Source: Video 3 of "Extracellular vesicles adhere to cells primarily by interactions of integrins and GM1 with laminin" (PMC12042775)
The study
The authors collect small extracellular vesicles from tumour cell lines and use single-particle imaging and super-resolution microscopy to ask which molecules govern their attachment to extracellular matrix and recipient cells.

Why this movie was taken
It belongs to a set imaging vesicles together with one matrix component at a time on living cells. The recipient is a living human fetal lung fibroblast (MRC-5), apical surface, oblique illumination. Green: single vesicles from PC3 human prostate cancer cells, carrying CD63-Halo7 labelled with TMR. Magenta: antibody-stained fibronectin, as a dSTORM movie; each image pools 1,002 raw frames (about 5 s), advanced by 6 raw frames (30 ms) per step, so magenta is a rolling reconstruction. Green is averaged over 6 raw frames. Single merged panel after a title card; white arrowheads were added by the authors to point out vesicles. Real-time replay, 33 frames/s; no printed clock. Scale bar 2 µm.

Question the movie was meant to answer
Where are the vesicles relative to fibronectin structures on the living cell surface, and does this change over time?

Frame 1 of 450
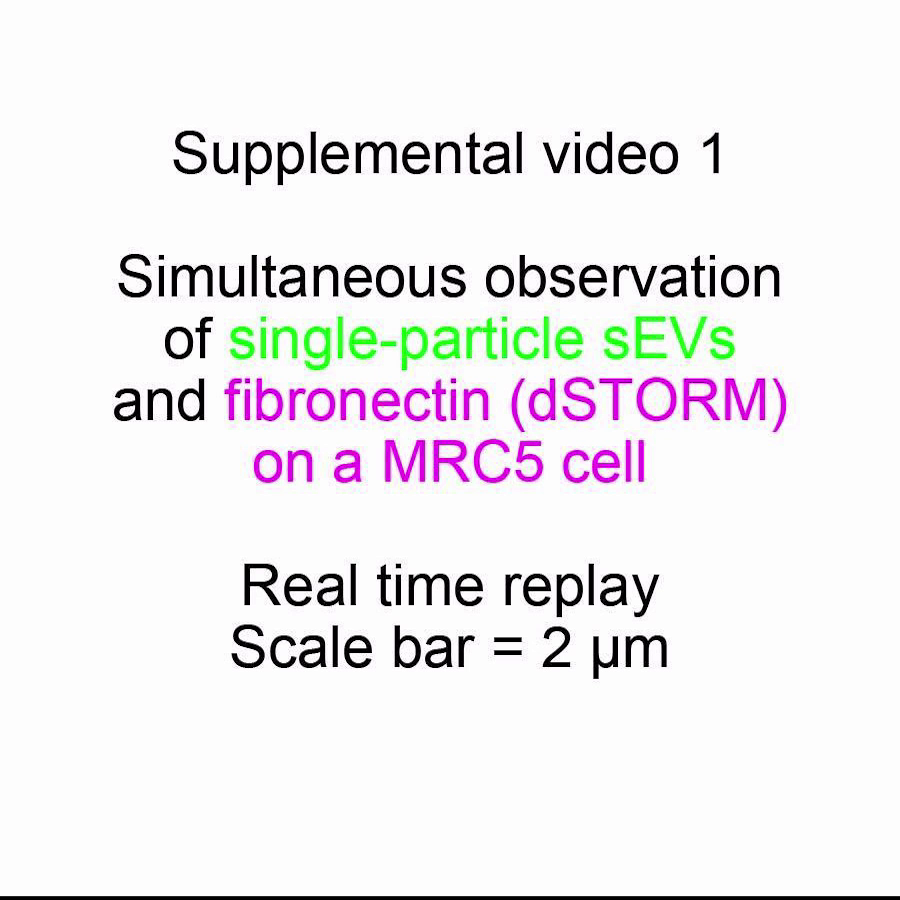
A fibroblast coats itself in matrix that it makes and shapes, and this experiment asks whether vesicles shed by a tumour cell settle on one component of that coat. In fibroblasts generally, fibronectin is secreted as dimers, captured by integrins such as α5β1, and stretched by actomyosin pull until hidden binding sites open and the molecules join into fibrils. Small extracellular vesicles, typically around 100 nm across, carry tetraspanins such as CD63 along with integrins and glycolipids, so a PC3 vesicle could bind fibronectin directly, bind another matrix protein such as laminin, or bind the plasma membrane itself.

Each behaviour should leave a different trace. A vesicle held by a fibronectin fibril should stay on it and barely move; one held elsewhere should sit apart from fibronectin or wander independently of it. Overlap alone would not prove binding, since other matrix proteins may share the same fibrils. The fibronectin image pools about 5 s, so it reports where the scaffold persists, while vesicle positions are refreshed every 30 ms.

This frame is only the title card, naming the vesicles, the fibronectin and the MRC-5 cell, so it shows nothing yet about attachment, motion or the fibroblast's state.

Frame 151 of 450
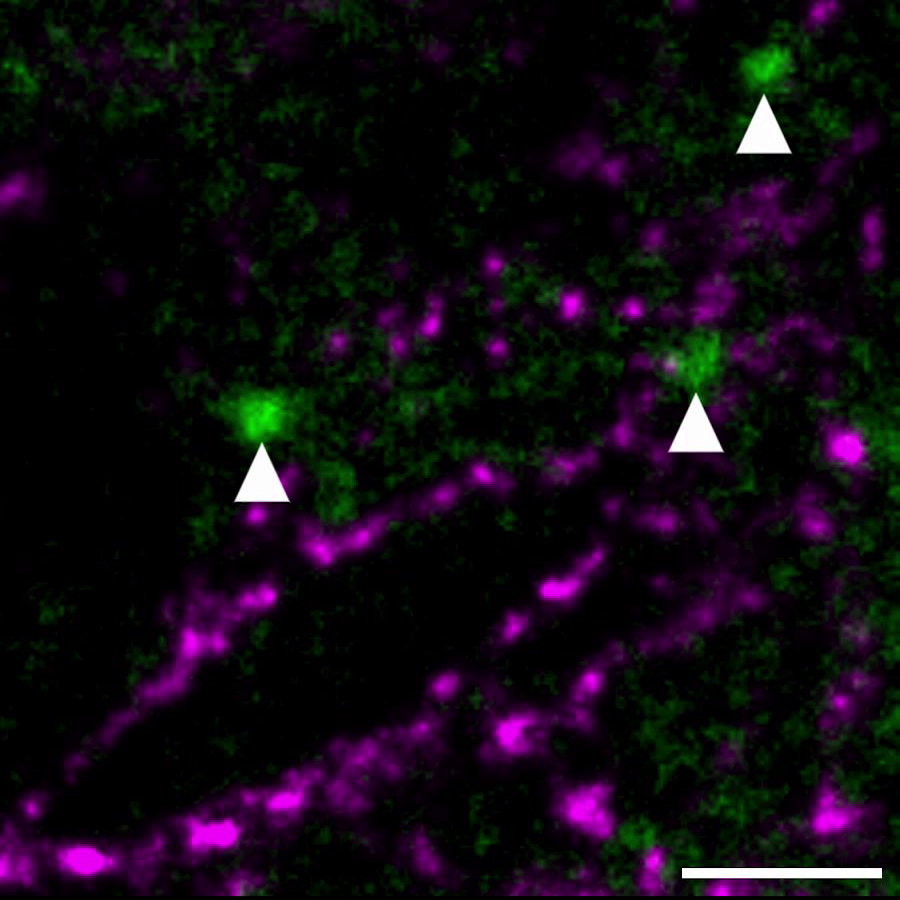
The fibroblast has built fibronectin into long, roughly parallel fibrils on its upper surface, and none of the three marked tumour vesicles is centred on them. The shared direction of the fibrils probably reflects integrins pulling the matrix along aligned actin bundles, though neither is labelled here. Their beaded look may be real clustering or patchy antibody and blinking, and the separate spots could be short, immature assemblies.

Two of the vesicles lie about 0.6-0.7 µm from the nearest fibronectin, farther than their blurred images would account for. The third, dimmer vesicle sits among fibronectin patches: its image touches a small one whose centre is about 0.27 µm away, which leaves roughly 0.15-0.2 µm to the patch's edge. A bound vesicle about 70 nm across should centre only about 40 nm from its anchor [PMC13276562], so contact with that patch looks unlikely, though sparse undetected fibronectin remains possible. The authors' white arrowheads agree, since in the companion laminin movie that shade marks vesicles lying alone. Another matrix protein, such as laminin, or the membrane itself may hold these vesicles. This first view of the cell cannot yet show whether they are held in place or drifting.

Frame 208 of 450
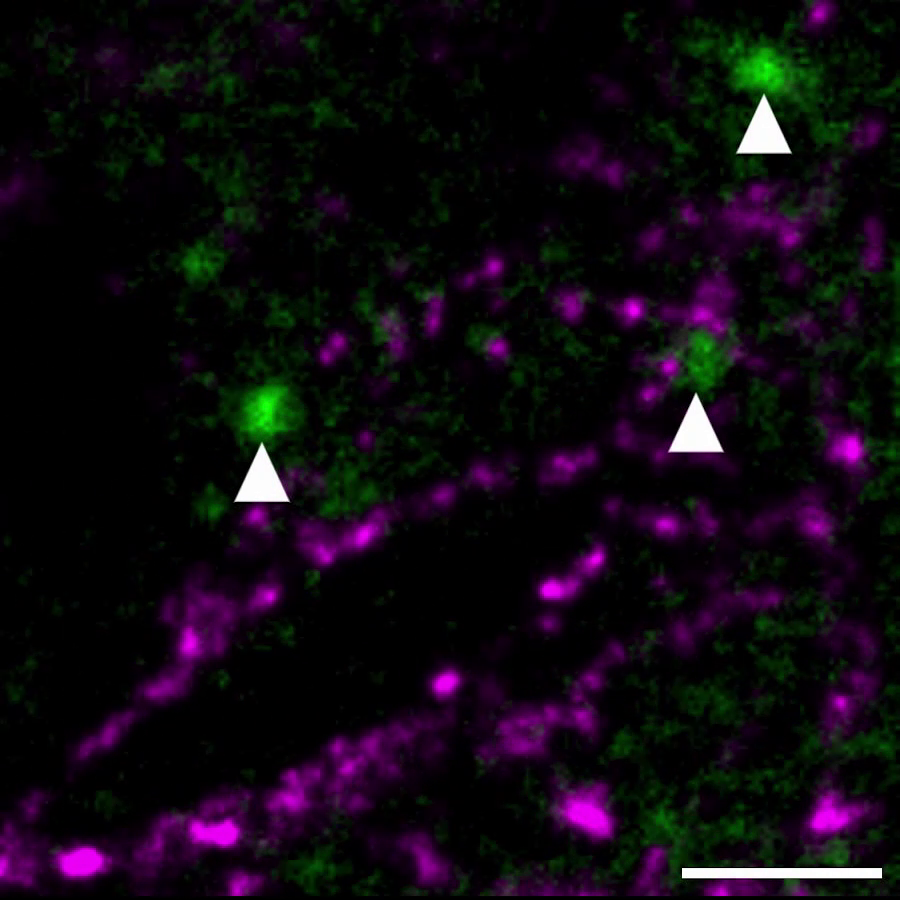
All three marked vesicles are being held in place, including the two that lie clear of fibronectin. Over about 1.7 s each stays within roughly 0.1 µm of where it was, and its spread barely grows with time, so the motion is little more than the wobble of a blurred spot. A free particle this size in water would travel micrometres in that time, and even one loosely riding the membrane at about 0.1 µm²/s would probably wander most of a micrometre. They are therefore probably tethered, perhaps to unlabelled matrix such as laminin, which PC3 vesicles bind through α6 integrins in other experiments [PMC13276562], or to confined membrane receptors. A fainter unmarked spot just below the left vesicle also keeps its place, about 0.45 µm from a bright fibronectin spot, and may be another tethered vesicle.

The dimmer vesicle keeps its place beside a small fibronectin spot about 0.27 µm from its centre, close but not shown to touch. Diffuse CD63-Halo7-TMR light flares twice at the edge of the view, early on and again shortly before the end, probably from free particles above the cell.

The fibronectin scaffold keeps its layout. Its beads change in brightness, but about two-thirds of the pooled data are shared between these two images, so this more likely reflects dye blinking than remodelling.

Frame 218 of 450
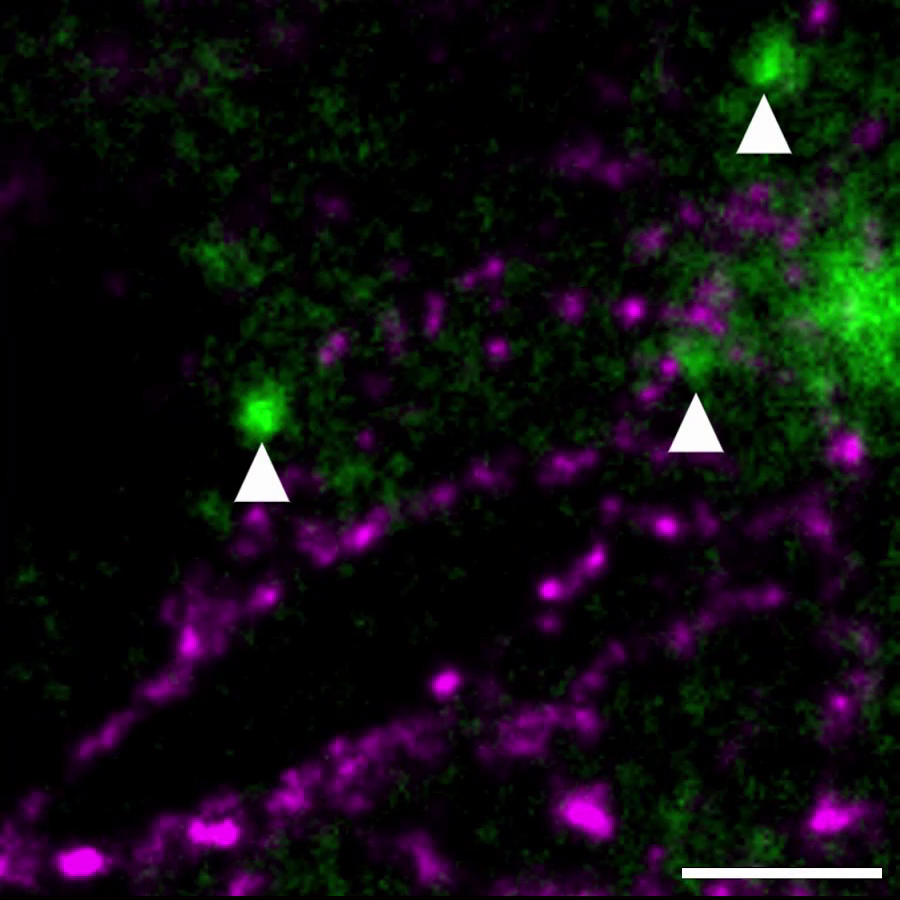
A diffuse CD63-Halo7-TMR source has probably drifted over the fibroblast from the medium, returning to an edge of the view where similar light had briefly flared, while the three marked vesicles stay put. Over about 0.3 s a faint haze on the outer side of the dimmer vesicle, some 2 µm from it, grows into a cloud more than 1.5 µm tall, far broader than an attached vesicle, as expected for something out of focus above the apical surface. It brightens as it moves inward, perhaps while also sinking toward the focal plane. Since its spread-out light looks greater in total than a single marked vesicle's, it could be a vesicle cluster or labelled debris. Nothing here shows it attaching.

The marked vesicles shift by only about 0.1 µm, still within the wobble of their spots, which supports tethering. The dimmer one now has the cloud's glow behind it, so its weaker contrast is not evidence of release. Fibronectin keeps its layout, but over 90% of its pooled data are shared, so this interval cannot test remodelling.

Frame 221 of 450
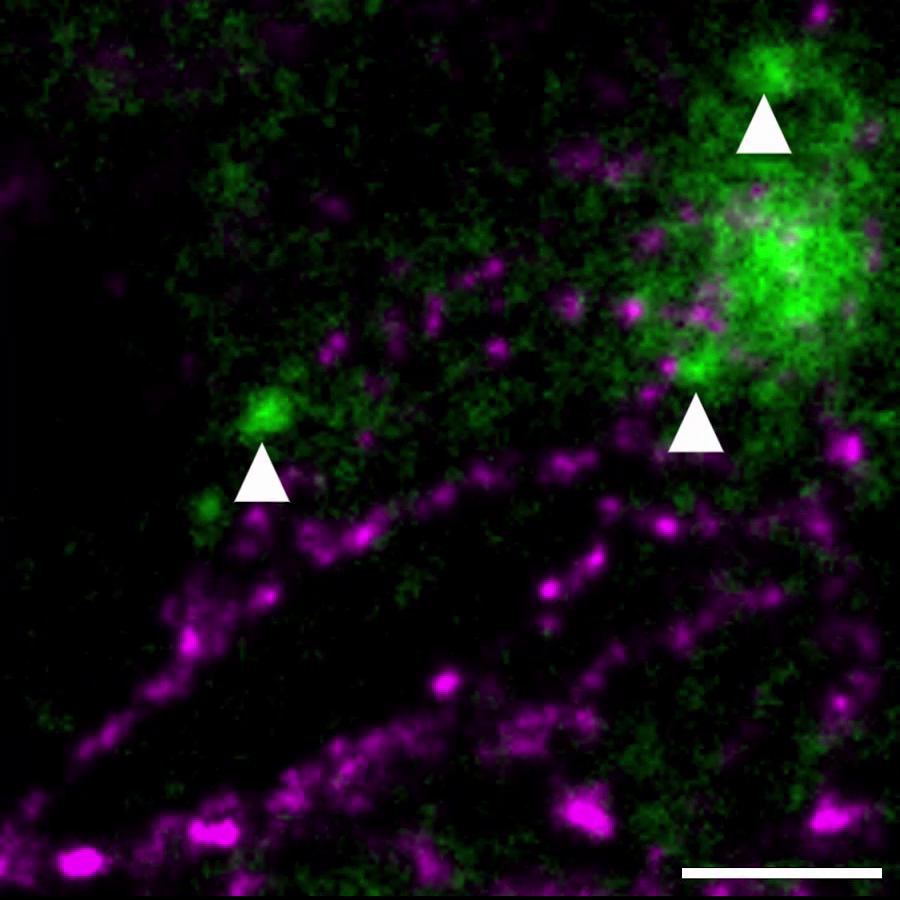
The drifting CD63-Halo7-TMR source is still travelling above the fibroblast and has not been captured, although its light now overlies the fibronectin patches between two of the marked vesicles. In about 90 ms the cloud's centre moves roughly 0.8 µm, first inward, then turning toward the upper marked vesicle. Steps of this size suit Brownian motion in medium of a particle one to a few hundred nanometres across, though local flow could contribute and so few steps cannot separate them. The cloud stays about 2 µm broad without sharpening into a spot, which weakens my earlier guess that it was sinking toward focus. Its overlap with fibronectin is therefore probably projection through depth, not contact.

The marked vesicles make a useful contrast: each stays within about 0.15 µm, close to the wobble of its spot. The dimmer one is distinct again beside its fibronectin spot, confirming that it was not released. Fibronectin shares about 98% of its pooled data here, so its constancy says little.

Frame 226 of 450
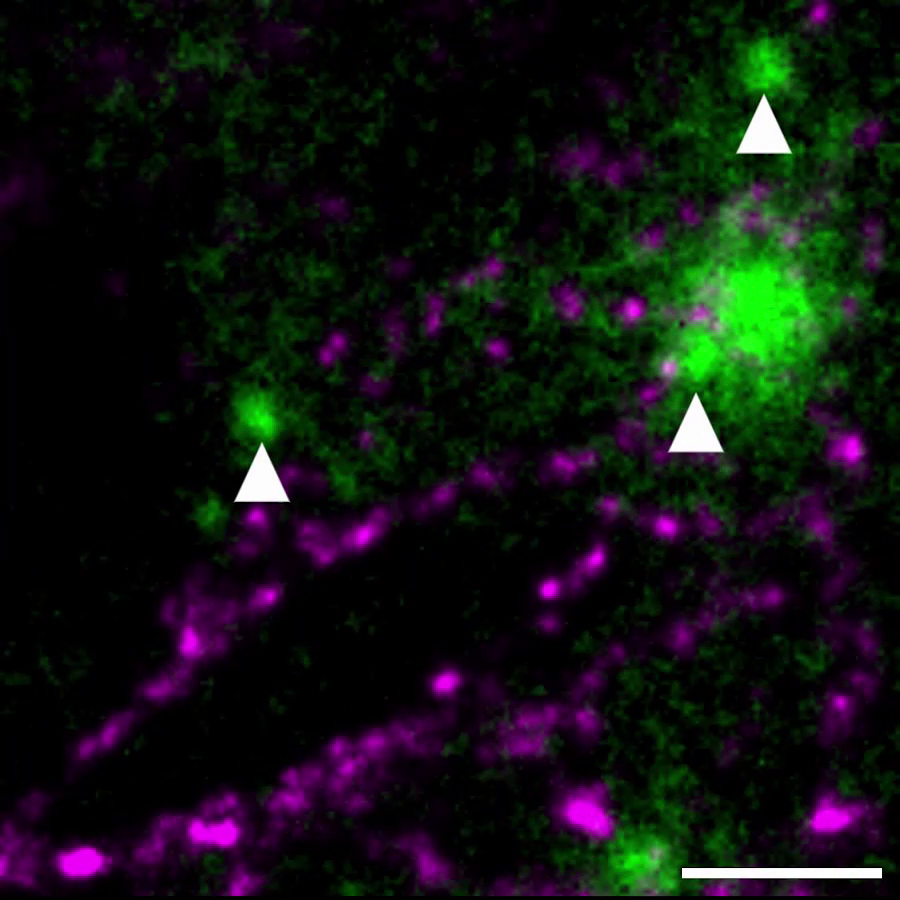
The drifting CD63-Halo7-TMR source is now probably closer to the fibroblast's surface, though it has not been captured. Within the first 30 ms its light gathers into a brighter core about 1 µm wide, so my doubt in the last note about sinking now looks too strong, and the core stays bright for the rest of the interval. Over about 150 ms it first moves outward, then doubles back toward the dimmer marked vesicle, ending about 0.8 µm from it. This reversal fits Brownian motion better than steady flow. The core is still broader than an attached vesicle, and its fibronectin overlap remains projection rather than demonstrated binding.

The dimmer vesicle stays beside its fibronectin spot as a separate lobe; its apparent brightening is probably added light from the cloud. The other two also hold their places, away from clear fibronectin. A second diffuse source appears near a bright fibronectin aggregate at the end of the interval, probably another particle entering from the medium. The fibronectin layout is unchanged, but the pooled data overlap too much to test remodelling.

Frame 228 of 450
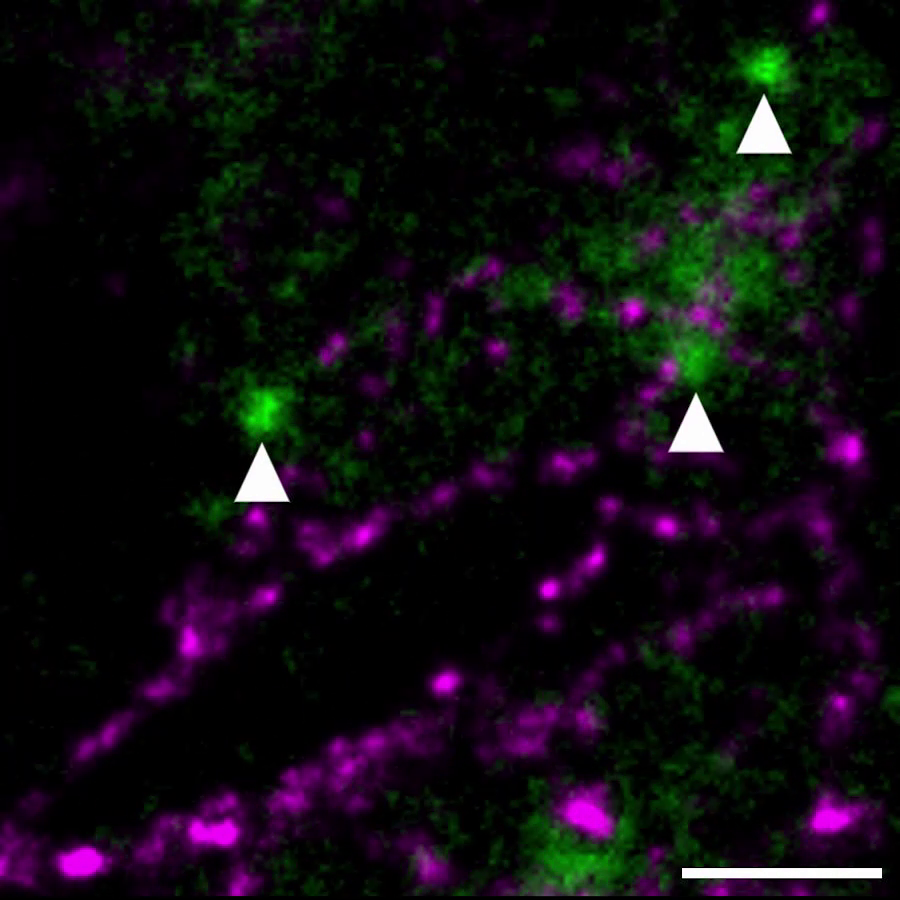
The drifting CD63-Halo7-TMR source has probably moved back out of focus without being captured, so its approach to the fibroblast was only a passing encounter. Its compact core breaks up within 30 ms, and by 60 ms only a dim, broad haze remains, centred about 0.7 µm away on the side toward the upper marked vesicle. Broadening together with dimming favours a change in height over bleaching alone. The sinking I inferred in the last note was therefore at most a brief excursion, as Brownian motion would produce, and even passing over fibronectin did not hold the particle.

The dimmer marked vesicle remains in place beside its fibronectin spot and loses its extra brightness as the cloud fades, supporting borrowed light rather than new cargo. The other two also stay within about 0.1 µm. The second source shifts roughly 0.6 µm to lie below the bright fibronectin aggregate, but it remains diffuse, so this overlap is not evidence of binding.

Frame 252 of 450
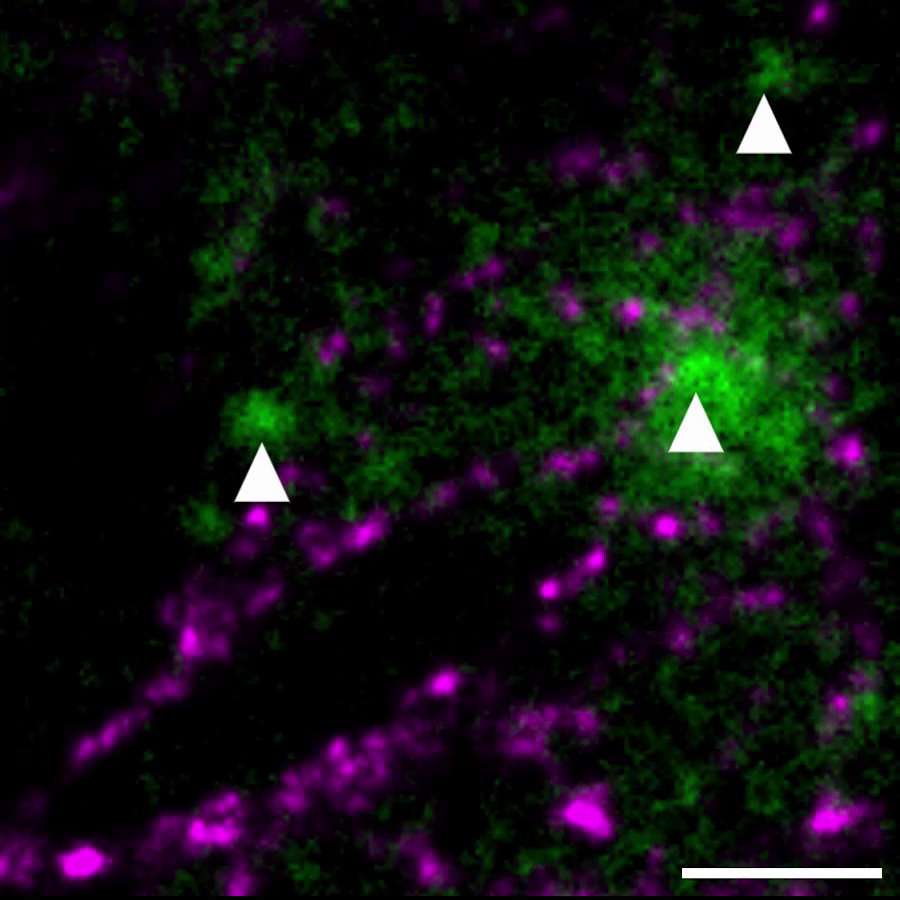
Free CD63-Halo7-TMR particles keep visiting the fibroblast surface without being captured, while the three marked vesicles stay tethered. The source by the bright fibronectin aggregate moves about 1.2 µm past it in 120 ms, then fades from view, so its earlier overlap did not reflect stable binding. A compact source later appears among the lower fibronectin patches but is gone from there within 120 ms, too brief to show attachment.

Between the dimmer and upper vesicles, a cloud fades, returns and fades again; a new haze then spreads over the dimmer vesicle. My "passing encounter" was therefore too final: one particle may be bobbing through focus, or several may be arriving.

The dimmer vesicle stays beside fibronectin until this last glow obscures it, so its brightening is not evidence of fusion or docking. The upper vesicle dims in place, probably through bleaching or a small height change, while the left one mainly flickers. Fibronectin keeps its layout, but about 86% of its pooled data are shared.

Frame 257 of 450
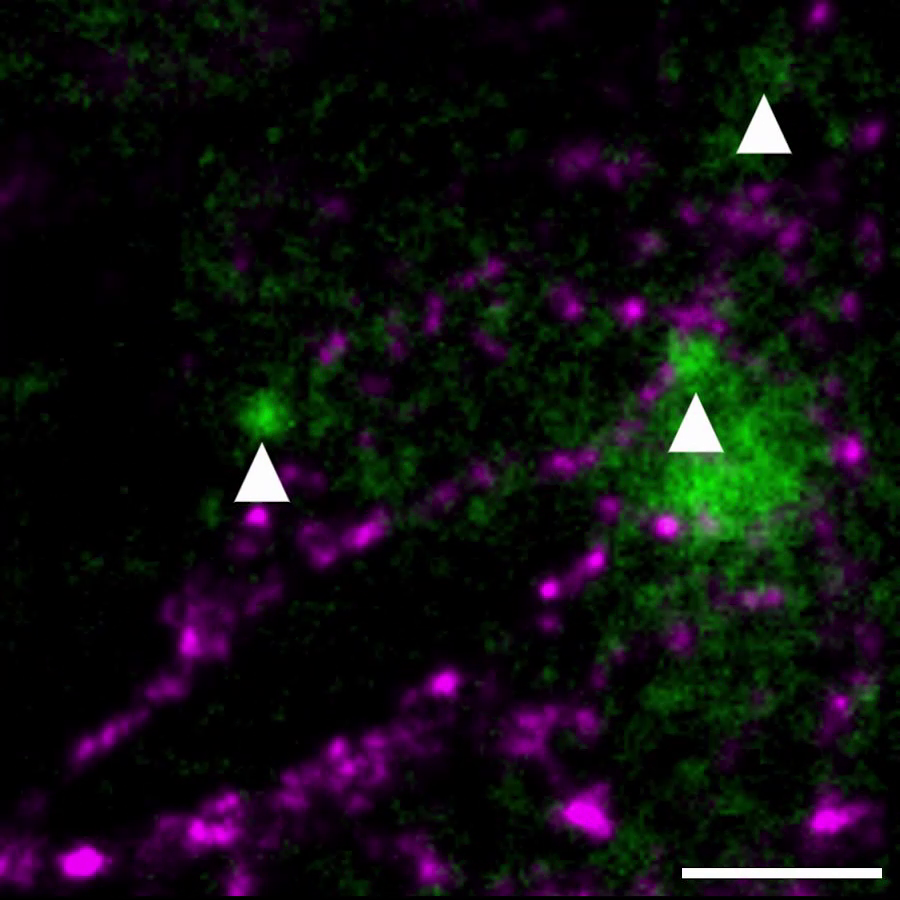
The dimmer marked vesicle has kept its hold on the fibroblast while a CD63-Halo7-TMR particle wandered over it and began to leave. Over about 150 ms the cloud covers the vesicle, slips aside at 60 ms, returns, then moves away from the upper vesicle to centre about 1.2 µm from the dimmer one. The vesicle reappears as a separate spot in its old place, about 0.3 µm from the fibronectin patch, supporting the view that the added brightness was borrowed, with no sign of fusion or capture.

The back-and-forth path again suits Brownian motion. The particle stays more than 1 µm broad, so it is probably still above the focal plane, and its new overlap with lower fibronectin is not binding.

The left vesicle holds its position. The upper one brightens briefly in place, then nearly disappears; that recovery argues against bleaching alone, but whether it has detached is unresolved. Fibronectin is unchanged, with about 97% of its data shared.

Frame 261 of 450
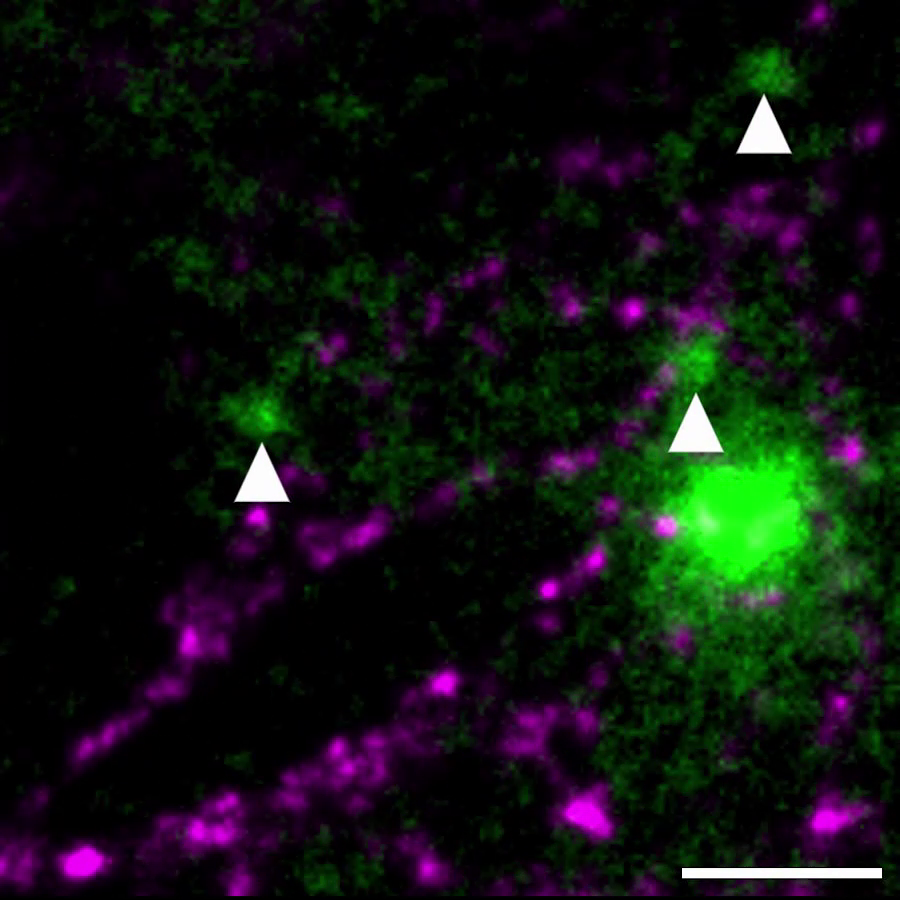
The drifting CD63-Halo7-TMR particle is probably dropping toward the fibroblast's surface again, this time gathering far more light than on its earlier approach. Over about 120 ms its haze first condenses, then abruptly becomes a saturated core that widens to about 1.2 µm. Clipping exaggerates that width, so the widening need not mean spreading or a return out of focus. It greatly outshines the marked vesicles, strengthening the case for a cluster, a large vesicle or labelled debris. Its centre shifts only about 0.2 µm in the last 30 ms, which may reflect slowing near the surface, but one short step cannot show capture. The fibronectin patches under its edge were already there, so binding to them remains unproven.

The upper marked vesicle reappears at its old site within 30 ms and stays visible, so its near-disappearance was not detachment; blinking or a brief height change is likelier. The other two also hold their places, and the dimmer one is now about 1.6 µm from the bright particle. The fibronectin layout is unchanged.

